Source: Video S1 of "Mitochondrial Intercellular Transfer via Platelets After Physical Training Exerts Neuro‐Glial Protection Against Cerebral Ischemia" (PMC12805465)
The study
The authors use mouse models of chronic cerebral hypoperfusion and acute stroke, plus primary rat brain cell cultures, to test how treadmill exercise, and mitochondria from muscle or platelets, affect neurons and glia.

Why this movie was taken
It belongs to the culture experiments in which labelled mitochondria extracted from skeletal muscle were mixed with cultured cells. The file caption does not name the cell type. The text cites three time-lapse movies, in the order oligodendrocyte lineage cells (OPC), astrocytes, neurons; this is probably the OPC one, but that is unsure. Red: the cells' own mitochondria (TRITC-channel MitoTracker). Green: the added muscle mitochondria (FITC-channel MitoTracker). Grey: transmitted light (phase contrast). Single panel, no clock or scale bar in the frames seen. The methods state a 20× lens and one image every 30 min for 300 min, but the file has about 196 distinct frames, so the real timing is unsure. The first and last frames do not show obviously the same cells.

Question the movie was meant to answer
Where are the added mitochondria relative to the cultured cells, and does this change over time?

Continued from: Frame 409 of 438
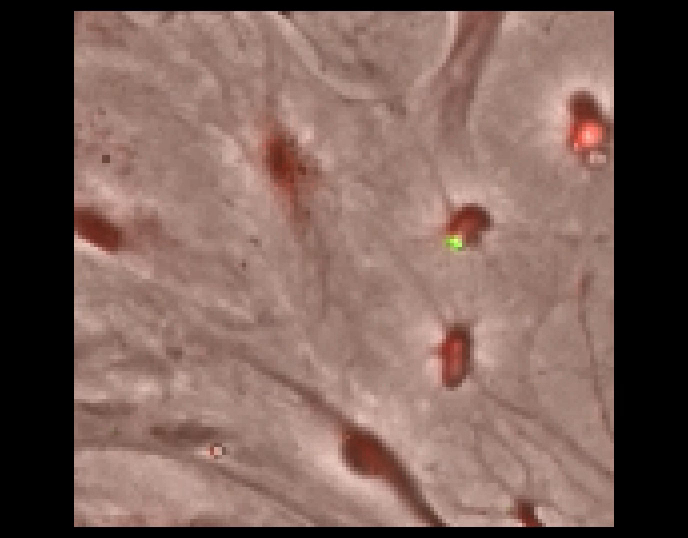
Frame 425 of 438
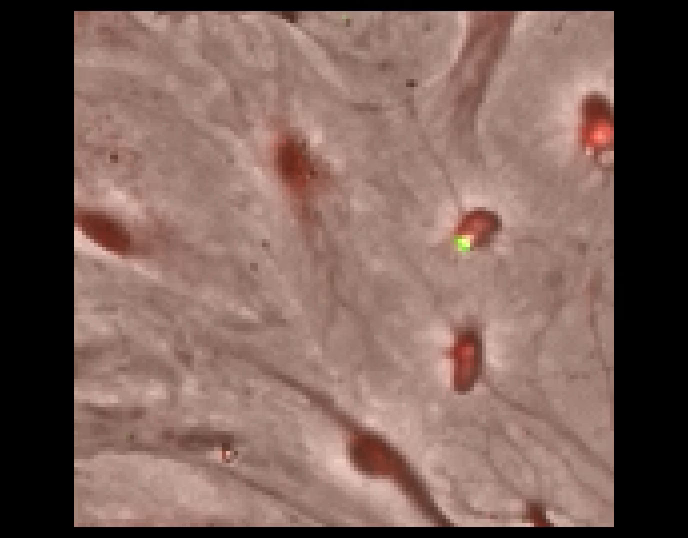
The muscle-derived aggregate now stays with its nearest cell: the two travel together through the drift with almost no change in spacing, unlike the earlier slips over the flat layer. This favours adhesion to that cell's surface or edge, though both could still be held separately on the layer beneath. The cell's short lobe beside the aggregate shrinks by about mid-interval, leaving a smoother oval instead of closing around the clump. That weakens my suggestion of early engulfment and fits a passing ruffle. The bright patch where FITC and TRITC signals meet persists, while the cell's own core becomes paler and more refractile. The patch could therefore be overlap in projection or bright phase contrast beneath the dye, so it does not show fusion or uptake. The FITC MitoTracker remains compact and partly outside the body.

A long, thin thread becomes clearer from the cell's opposite side, so its earlier loss was probably partly defocus. The lower cell keeps its flank spike. Another FITC speck appears far from both cells, with no visible target.

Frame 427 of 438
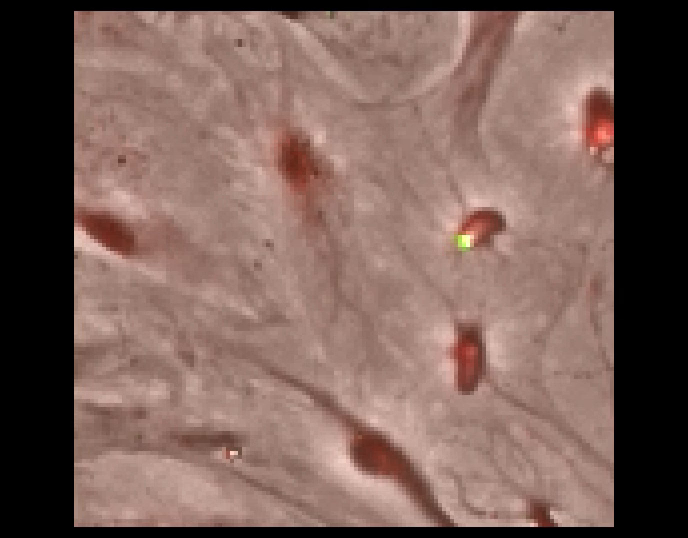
The muscle-derived aggregate stays against its nearest cell over this very short interval, overlapping the cell's edge with no sign of moving deeper. Its FITC MitoTracker remains a compact spot partly outside the TRITC-positive body. It lags the drifting cells very slightly, too little to count as slippage, so surface adhesion remains the best reading and uptake is still unproven. The cell becomes a little longer and more curved, with its mass extending away from the aggregate. This is probably minor cytoskeletal reshaping.

That cell's thin thread is harder to follow beyond its base, while the pale-edged flat cell shows a clearer, smoothly curved margin. Focus could explain both, so I would not infer retraction.

The distant FITC speck moves against the shared drift towards the field's edge, so it is probably suspended or barely attached, unlike the aggregate. Elsewhere, TRITC-labelled mitochondria stay in the cell bodies.

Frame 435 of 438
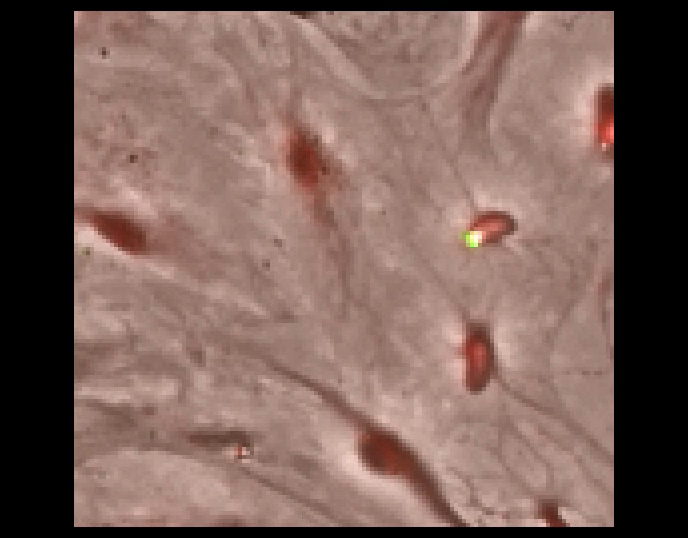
The muscle-derived aggregate remains attached to its nearest cell and is still not shown to enter it. Nothing changes at first. Then, in one step, the culture drifts and the cell straightens from a curved shape into a smoother, tilted oval, losing the small bulge on its lower flank. The aggregate keeps its place at the cell's edge while the body reshapes, which strengthens the case for adhesion to that cell's surface. Its FITC MitoTracker is still a compact spot, partly outside the TRITC-positive body.

The cell's thin thread is clear again, running from the body toward the pale-edged flat cell, so its fading in the last interval was probably defocus, not retraction. The lower cell's upper thread and flank spike also persist.

The distant FITC speck leaves view, while another appears near the cell at the opposite edge, clear of its body. Free material therefore still seems to pass through, probably suspended, and only the large clump shows a lasting cell association.

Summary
Small process-bearing cells, of an identity not settled here, lie over a flat layer, probably astrocyte-like. Their TRITC-labelled mitochondria stay concentrated in the cell bodies throughout. They keep remodelling their protrusions, probably through actin and microtubule turnover, while the whole culture drifts across the field. Times are frame numbers because the real interval is uncertain; the file holds only about 73 distinct images, each shown for six frames, so changes come in steps.

No added muscle mitochondria are evident at frame 1. A dense clump with at most weak FITC signal passes through before frame 31, and a bright FITC aggregate lodges beside a long process at frame 43. Until about frame 247 it turns, mostly in one sense and for roughly two turns, while slipping only a little, as expected of weak contacts with the flat layer or matrix. The turning then nearly stops, and the aggregate nears one cell in irregular steps. It meets that cell's margin by 373, overlaps it by 409, and keeps its place at the edge through 435 even as the body reshapes. Adhesion to that cell is the best reading. Slow towing, passive slippage or early engulfment remain possible. Meanwhile, the cell with radiating projections keeps its main process until about 313, after which it fades, but its body narrows and loses most projections from about 235.

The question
Partly answered. The position of added mitochondria does change: none are evident at frame 1, the main aggregate lies between processes at 153, nears a cell body at 283 and 355, and overlaps its edge at 435. The cells' shared drift does not account for this: relative to the culture the aggregate moved by about three cell-body widths, while the cell it reached moved by less than one. Most small FITC specks pass through or rest on the flat layer.

The movie does not show uptake. The signal stays compact and partly outside the TRITC-positive body, and a projected image cannot separate surface attachment from entry. In uterine mesenchymal cells, isolated mitochondria attached to the surface were engulfed and then gathered near the nucleus [PMC4190914]; no such gathering is seen here. MitoTracker can also pass between cells without mitochondria [PMC13030966]. One aggregate on one cell cannot show preference, and cell type remains unconfirmed.

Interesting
First, the aggregate's free turning ends at about the time its approach begins, and its orientation is nearly fixed from about 325 to 391. This could mark a change from loose contact to a firmer hold, perhaps a strand from the cell, rather than passive sliding. I am fairly sure of the change in turning but unsure of the cause, because the approach also runs against the drift. Inert beads of similar size and actomyosin inhibition would help.

Second, the aggregate ends at one end of the cell, near the base of its thin thread, after the neighbouring lobe shrank. In another of the paper's movies a FITC clump likewise sits at a process base and later overlaps the cell body. This might mark an adhesive or ruffling membrane site. Confidence is low. Confocal stacks with membrane and actin labels, plus an impermeant quencher or surface-stripping wash, could test attachment and entry.

Third, the cell with radiating projections became an elongated body with a refractile protrusion without visibly touching the aggregate, and late on two other cell bodies became more refractile, only one of them in contact. Many cells also become refractile in the paper's denser culture movie. This could be ordinary remodelling, imaging stress or focus. I am fairly sure of the shape change. Lineage and viability markers and mitochondria-free controls would separate these.

